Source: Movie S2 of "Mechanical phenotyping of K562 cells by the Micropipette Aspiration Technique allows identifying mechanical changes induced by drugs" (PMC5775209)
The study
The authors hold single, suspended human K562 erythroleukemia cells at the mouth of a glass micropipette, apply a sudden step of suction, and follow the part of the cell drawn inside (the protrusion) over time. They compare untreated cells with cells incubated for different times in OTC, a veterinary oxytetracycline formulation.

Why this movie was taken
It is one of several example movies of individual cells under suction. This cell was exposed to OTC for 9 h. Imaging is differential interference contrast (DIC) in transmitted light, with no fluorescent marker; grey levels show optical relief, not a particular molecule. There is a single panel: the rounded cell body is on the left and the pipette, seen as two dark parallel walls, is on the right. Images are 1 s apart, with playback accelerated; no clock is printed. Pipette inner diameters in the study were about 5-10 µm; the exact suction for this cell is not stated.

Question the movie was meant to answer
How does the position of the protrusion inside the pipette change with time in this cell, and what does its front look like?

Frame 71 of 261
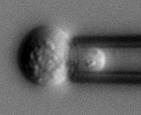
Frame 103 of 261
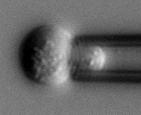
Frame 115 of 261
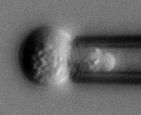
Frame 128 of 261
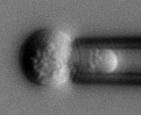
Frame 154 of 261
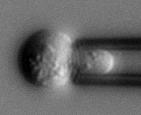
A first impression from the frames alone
Pull-back gets stronger and starts sooner with each failure, ending in overshoot. Seen, using the positions measured in the notes: clear retraction begins about 30 s, then 15-20 s, then 12-14 s after inflation slows or ends. It recovers roughly 40%, 85% and 160% of the gain from the failure before it. Known from other blebbing cells: cortex re-forms under a bleb and retracts it. That alone predicts repeated cycles, not a trend. Inference: the cell may reinforce its cortex under repeated load, through RhoA and myosin II recruitment or thicker actin. A slow loss of suction or a growing leak could give the same trend, and there are only three cycles in one cell.

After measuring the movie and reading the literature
Strongest pull-back happened because suction was switched off
In this one cell, the third and largest of three pull-backs began when the experimenters turned the suction off about 207 seconds into the movie, so only two pull-backs remain at constant suction, too few to show a growing trend.

What cannot be tested comes first: these DIC movies carry no actin or myosin marker, so cortex reinforcement cannot be examined directly, and only two of this cell's three pull-backs took place at constant suction.

A human leukaemia cell held at a pipette mouth is sucked in, blebs at its tip, and creeps back. The first reader saw three such cycles, each pull-back larger and earlier than the last, and suggested that the cell reinforces its cortex under repeated load.

The displacements are real. With pipette drift removed, the retractions recover 30%, 84% and 180% of the preceding advance, at -0.21, -0.26 and -0.55 px/s. The order of sizes is the same without drift subtraction.

The third pull-back is of a different kind. The tip was still advancing until frame 207, then reversed abruptly. The opposite end of the cell, outside the pipette, sprang back in the same frame. A joint backward step of tip and rear occurs nowhere else in the movie. A rear jump alone is not proof, since the third bleb also moved the rear, forwards, by 1.21 px.

The pressure record decides it. Figure 2c's inset holds near -30 Pa until about 206-210 s and then returns to nearly zero; the legend and text do not mention this. That Figure 2c is this movie is my inference, tested by reading 28 points from the plot: r = 0.99 at zero time offset. The plotted lengths are 0.43 of mine, a constant factor mostly explained if the authors normalised by diameter. Movie S3b shows the same joint recoil at its frame 207, and Figure 7a labels a release at about 205 s in another cell. After release the retraction stays fast for over 30 s, so active contraction may add to recoil; this was not separated.

At constant suction, the second pull-back is about 1.2 times faster and 1.4 times longer than the first and starts after about 23 s instead of 40 s. That is one comparison in one cell, and the first cycle includes initial entry. Elsewhere the evidence is mixed. The later retraction is smaller in Movie S3a (12.8 then 7.8 px) and, by eye, in Figures S13, S14 (lower trace) and S15. It is larger in Figure S14 (upper trace), and starts sooner in Figure S15.

The underlying cycle is what the authors report and attribute to cortical actin re-assembly, on the time scale described for blebs generally (PMC4632591). The overshoot is an effect of the pressure protocol; nothing biologically new is left.

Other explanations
1) Cortex reinforcement (RhoA / myosin II). The needed test, myosin or actin reporters or ROCK inhibition across cycles, cannot be run on DIC movies. For: cycle 2 against cycle 1 is about 1.2 times faster, 1.4 times longer and starts sooner at flat pressure; in Fig. S14 (upper black trace) the second retraction before release is larger by eye, about 4.8 against 3.3 µm; in Fig. S15 (bleb-like trace) the second retraction begins sooner by eye. Against: only two valid cycles here; cycle 1's gain includes initial suction-driven entry; the later retraction is smaller in S3a, in both runs of Fig. S13, in the lower black trace of Fig. S14 from first to second, and in Fig. S15, about 1.5 against 1.9 µm. Likelihood for the whole three-cycle trend 0.02; as contributor to cycle 1 versus 2, about 0.2.
2) Slow leak or gradual suction loss. Against: flat inset until a single step. 0.01.
3) Pipette drift or focus. Against: same order with and without drift subtraction; abrupt reversal at both ends of the cell. Below 0.01.
4) Spliced frames. Against: continuous images over frames 206-210. Below 0.01.
5) Ordinary cycle-to-cycle variation for cycle 1 versus 2: about 0.75, the default with two cycles in one cell.

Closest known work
PMC5775209 (source, opened): plots the trace and the pressure step in Fig. 2c and explains bleb cycles by cortical re-assembly; makes no claim of a trend. 
PMC4632591 (opened, passages only): general bleb cycle, expansion for about 10-30 s, cortex reforms, retraction over 1-2 min, repeating. Same sequence and time scale as cycles 1-2; a computational model without suction, and the passages read do not address strengthening. 
PMC7817837 (abstract in search only, not opened): calcium and ERM proteins during bleb retraction. 
The Brugués micropipette model cited by the source was not found in the search. 
Left as new: nothing biological; only the note that the last 54 s of Movie S2 are not at constant suction, which is already visible in Fig. 2c.

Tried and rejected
Drift (subtracted; order unchanged without subtraction), near-duplicate frames (none), gradual leak (inset flat). Rear jump as a sole marker of pressure change: rejected, because the third bleb also has one (+1.21 px). The pipette-averaged tip detector dips falsely at frames 113-114 and 186, when the new bleb is narrow; those frames were not used for retraction. The tracker was checked on S3b, where it finds the on step at frame 6 and the off step at frame 207. Rear-edge noise in S1, S3a and S4 was large (SD 2.5-3.0 px), so rear motion there was not used.

